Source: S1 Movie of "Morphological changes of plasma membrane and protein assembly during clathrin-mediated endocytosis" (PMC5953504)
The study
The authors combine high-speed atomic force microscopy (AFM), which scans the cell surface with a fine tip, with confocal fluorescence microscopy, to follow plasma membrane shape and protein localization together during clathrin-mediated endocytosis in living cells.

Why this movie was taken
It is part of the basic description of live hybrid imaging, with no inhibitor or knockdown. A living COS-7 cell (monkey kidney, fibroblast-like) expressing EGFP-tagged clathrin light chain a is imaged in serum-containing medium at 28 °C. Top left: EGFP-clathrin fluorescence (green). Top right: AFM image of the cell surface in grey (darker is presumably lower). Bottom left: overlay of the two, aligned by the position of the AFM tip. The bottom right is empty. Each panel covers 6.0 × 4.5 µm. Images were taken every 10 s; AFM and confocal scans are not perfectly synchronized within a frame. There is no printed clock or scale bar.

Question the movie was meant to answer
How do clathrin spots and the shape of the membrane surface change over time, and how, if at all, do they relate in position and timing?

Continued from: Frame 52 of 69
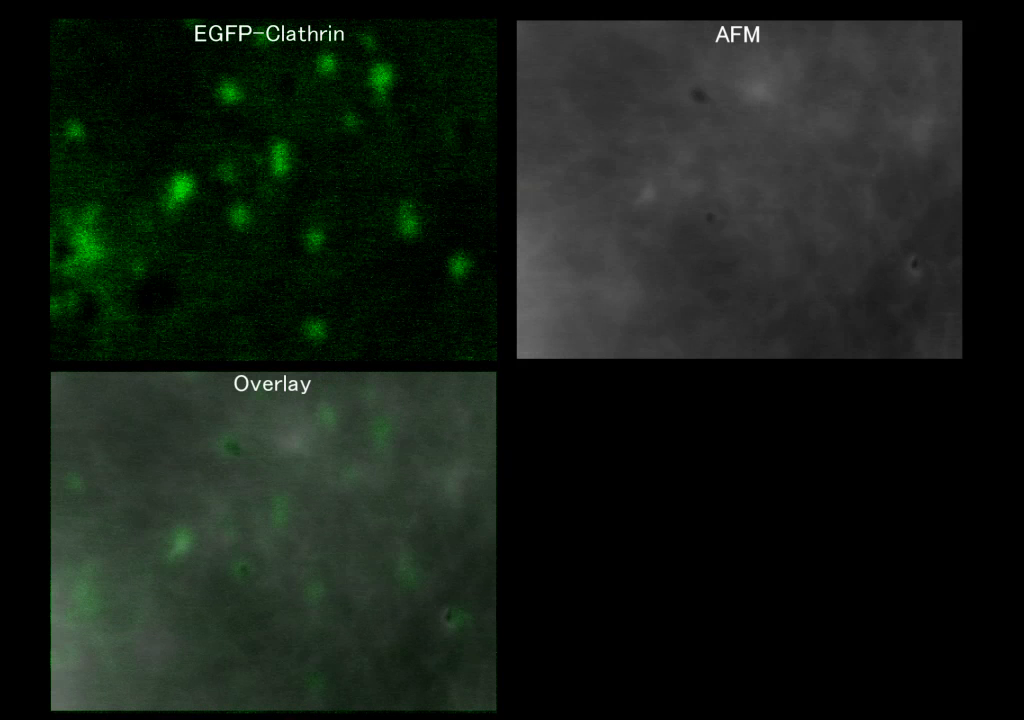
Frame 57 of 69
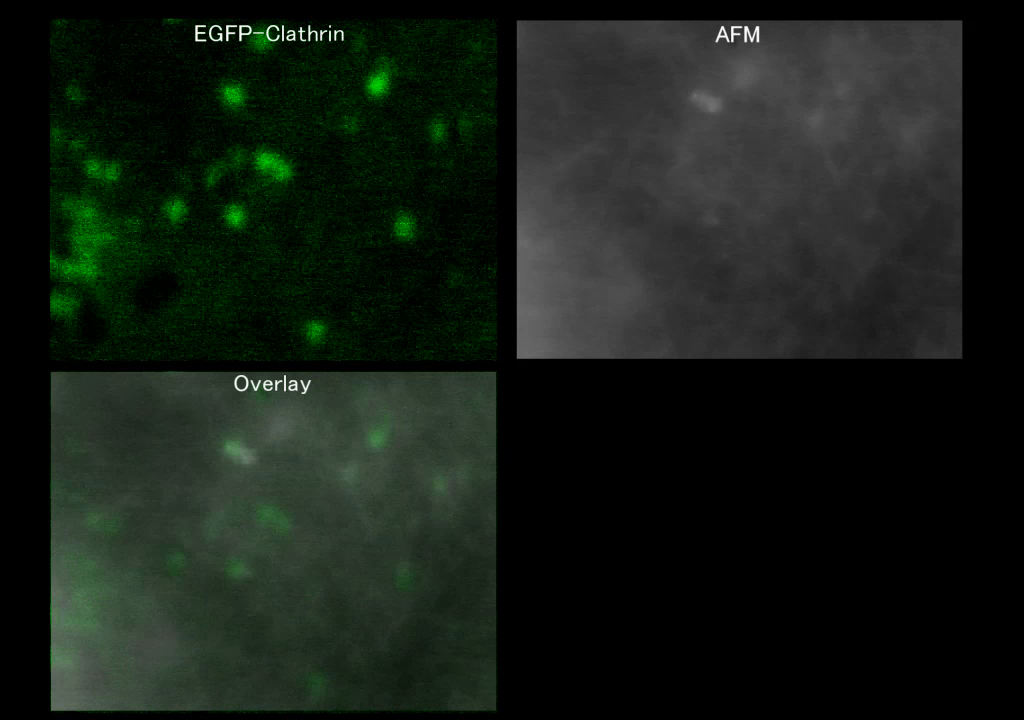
Three more coated pits close, and the lower-right one runs through to clathrin loss. A bump replaces its hole within about 10 s, then shrinks while EGFP fades over the next 30 s, consistent with scission and uncoating. The central pit caps about 30 s later with a tiny bump, and the top pit, after showing a small lip, gains a much larger, elongated cap within 10 s. Both coats brighten as they are capped. The top pit had been open for about 4 min and the central one for about 80 s, supporting a brisk closing step after a variable open phase; the differing caps may mean different amounts of actin.

At the left-of-centre pit, the cap vanishes within 10 s and clathrin at the pit's position halves at once, stretches, and largely fades over about 40 s, completing its sequence. Meanwhile another clathrin spot strengthens about 0.25 µm away. This could be a departing, partly coated vesicle or, since it goes on brightening, a new coat assembling next door.

A spot right of centre fades without any opening. Above the centre, mobile spots now form an arc around a dark core, again suggesting an endosome.

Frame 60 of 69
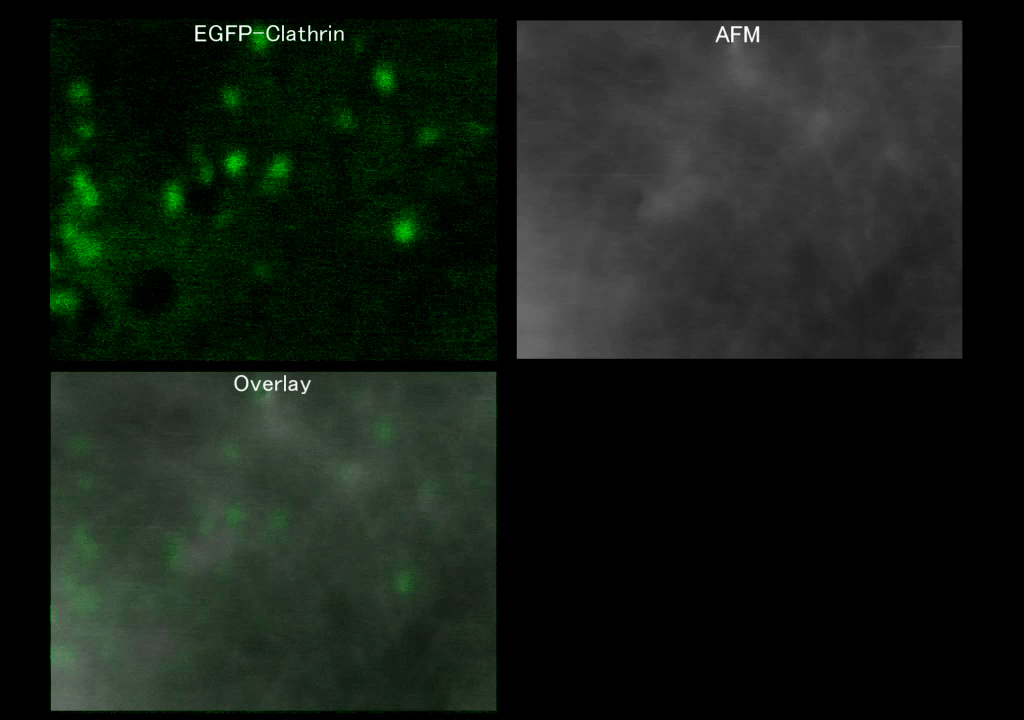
The central coated pit finishes its sequence: its tiny cap is gone within 10 s, and EGFP fades to a trace by 20-30 s with no hole reopening, again fitting scission and uncoating. The top pit runs later: its large cap shrinks and flattens over about 20 s, while clathrin dims but remains, so the cap can disappear before uncoating is complete.

The clathrin spot that strengthened beside the closed left-of-centre pit now begins to open. A shallow depression appears on it and sharpens by the end of the interval, so it is probably a new coated pit, again with clathrin first.

A second, smaller EGFP-free zone emerges near the left patch and travels toward the centre, with a broad bump that advances up to about 1 µm in the last 10 s. At the end the two coincide beside this new pit. This strongly supports a mobile organelle lifting the membrane, perhaps carried along microtubules. The older EGFP-free zone rounds up without a clear bump, so it may lie deeper.

A spot at the lower edge fades over 30 s without an opening, leaving its fate ambiguous. The right-hand spot brightens, also without one, and the arc above the centre separates into compact spots.

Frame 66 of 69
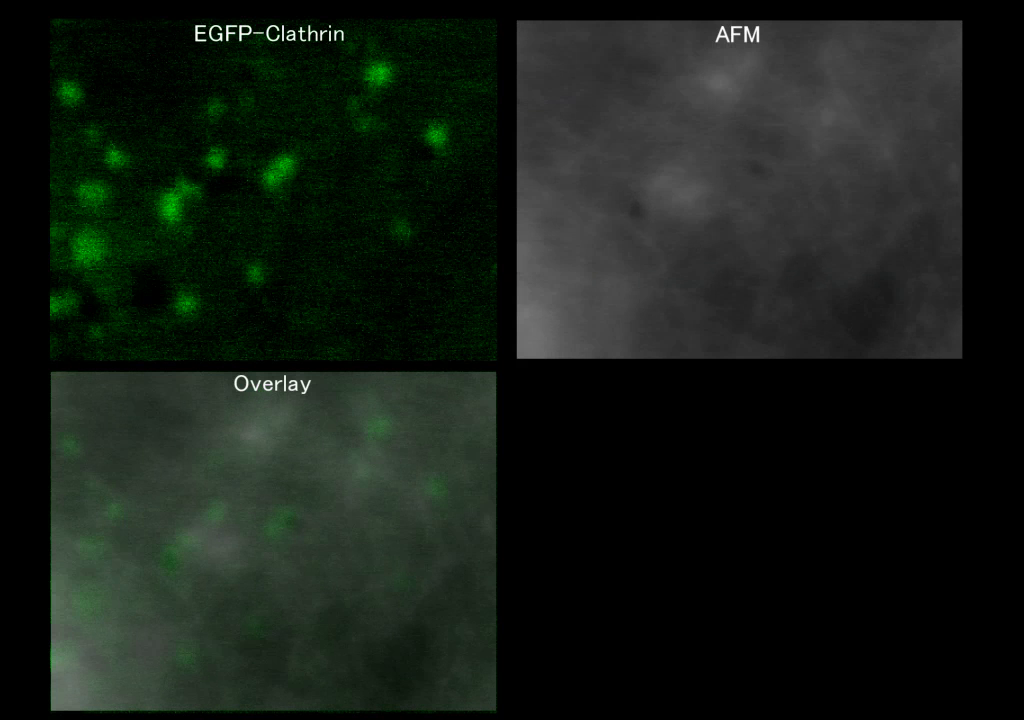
Two clathrin-bearing sites open more clearly to the outside as an older one finishes uncoating. Beside the travelling organelle, the shallow depression on the bright spot becomes a dark, sharp mouth over about 30 s. Near the centre, an elongated, double-lobed clathrin assembly gains a smaller depression in the last 10-20 s. Both fit clathrin first, opening later, and neither has capped. The second seems to lie among the compact spots left from the arc, so treating all of that clathrin as endosomal was probably too broad.

At the top pit, whose cap had already flattened, the remaining clathrin dims to nothing over about 50 s with no hole reopening. Its clearance is slower than at the other capped pits, so cap removal and clathrin loss need not keep pace.

The right-hand coat loses most of its EGFP over about 20 s, leaving a faint remnant. It never showed an opening, so uncoating after an unresolved closure, abortive disassembly and loss from focus remain possible. Two lower spots strengthen and persist without holes, perhaps young coats.

The organelle's rapid advance stops: its bump becomes compact, then broadens, while its EGFP-free zone shifts only about 0.3 µm and stays beneath it. The older EGFP-free zone still raises no clear bump.

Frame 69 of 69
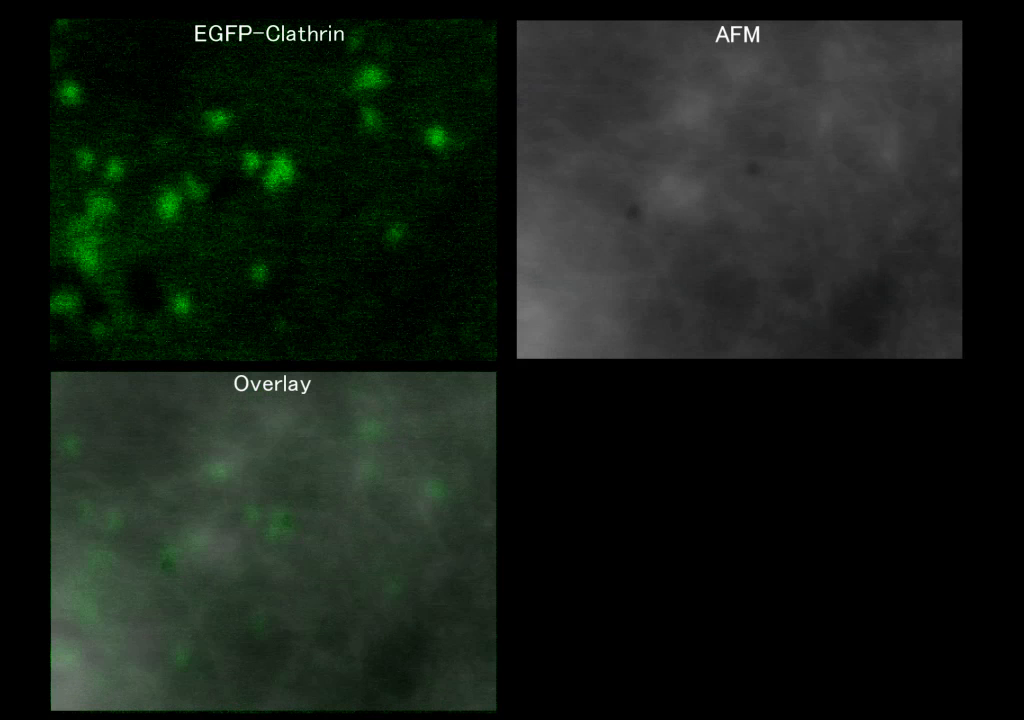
The two newest coated pits stay open and become better defined, so the movie ends with their fate unresolved. The mouth beside the travelling organelle darkens over persistent clathrin. Near the centre, the faint depression sharpens into a small dark hole while the double-lobed assembly draws into a compact, slightly brighter spot, as expected if the lattice bends and deepens. Neither has a cap, the step that preceded every closure seen here.

Other clathrin is still mobile. Above the organelle, one spot fades as another strengthens about 0.5 µm away, beside the central pit; either a moving carrier or separate turnover would fit. The left patch stretches and begins to divide. Near the top, a membrane bump shifts about 0.5 µm and flattens, ending almost over a brightening clathrin spot without a hole, perhaps an endosome below.

Overall, the movie supports clathrin first, opening later, then rapid capping before clathrin loss; actin and dynamin remain inferred.

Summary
This COS-7 membrane takes in cargo by building clathrin coats that bend it into pits, which then close. At 0 s it held many clathrin assemblies but only one clear opening on a spot. Eleven lasting openings were resolved, all on or beside clathrin. At sites where the start was seen, EGFP usually led the opening by about 10-30 s, for example near the upper right (open by about 180 s) and near the centre (about 210 s), and the coat kept growing afterwards. Closure followed a repeated pattern: a one-sided lip, then a bump replacing the hole within about 10 s. All nine pits that closed did so this way, from 90 s to a cluster of five at 490-560 s. In all nine, EGFP was brightest while the pit was capped, then was largely lost from that position within about 20-50 s of capping, consistent with scission and uncoating; the top pit's last trace took longer. Two newer pits remained open at 680 s. Many other clathrin spots moved, merged or vanished without openings, probably including endosomes and carriers. EGFP-free zones moved beneath membrane bumps, suggesting organelles. Dynamin, actin and scission were not imaged.

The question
Largely, yes. Position is clear: resolved pits and their caps lie within about 0.15 µm of clathrin (frames 34, 57, 69). The closing order is also clear: a cap replaces the hole while clathrin is at its brightest, and clathrin is lost afterwards (frames 11-15, 34-41, 46-51, 50-65). The opening order is clathrin first, but only just: mouths typically became visible when EGFP was at about half its later peak, so growth and bending overlap. In BSC-1 cells, bending was placed at about 70% of final clathrin (PMC5856840). Narrower early openings may have escaped the tip, and AFM and fluorescence are imperfectly synchronized within each 10 s frame. The relation is not one-to-one: many spots never showed openings, and some bumps had other origins. Open time varied from about 70 s to over 4 min.

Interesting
Sites may be reused. The central pits of frames 34 and 55 lie within about 0.1 µm, although the first coat had gone by frame 41, and the pit beside the organelle grew from clathrin that assembled about 0.25 µm from the left-of-centre pit as that one cleared. For eleven randomly placed pits, a pair as close as the central one would occur about 4% of the time, so this is suggestive only. Longer movies with tagged AP2 would test it.

Caps are one-sided, vary in size and form on different sides of the mouth, which argues against a fixed scan-direction artefact. In the companion CK666 movie, I count a cap at 11 of 13 closing pits before the drug and at no more than 2 of 28 after it, and one-sided bulges in COS-7 cells need Arp2/3 (PMC10393992). Branched actin is therefore the likely driver, though not seen here. The EGFP peak under the cap could be late clathrin addition or a shift relative to the focal plane; a second, cargo or membrane, marker would separate them.

Mobile EGFP-free zones sometimes lift the membrane (frames 1, 21, 69), probably as organelles pressing from below. I am fairly confident of an underlying object, not its identity. Mitochondrial, lysosomal and lipid-droplet markers, plus nocodazole, would test identity and transport.

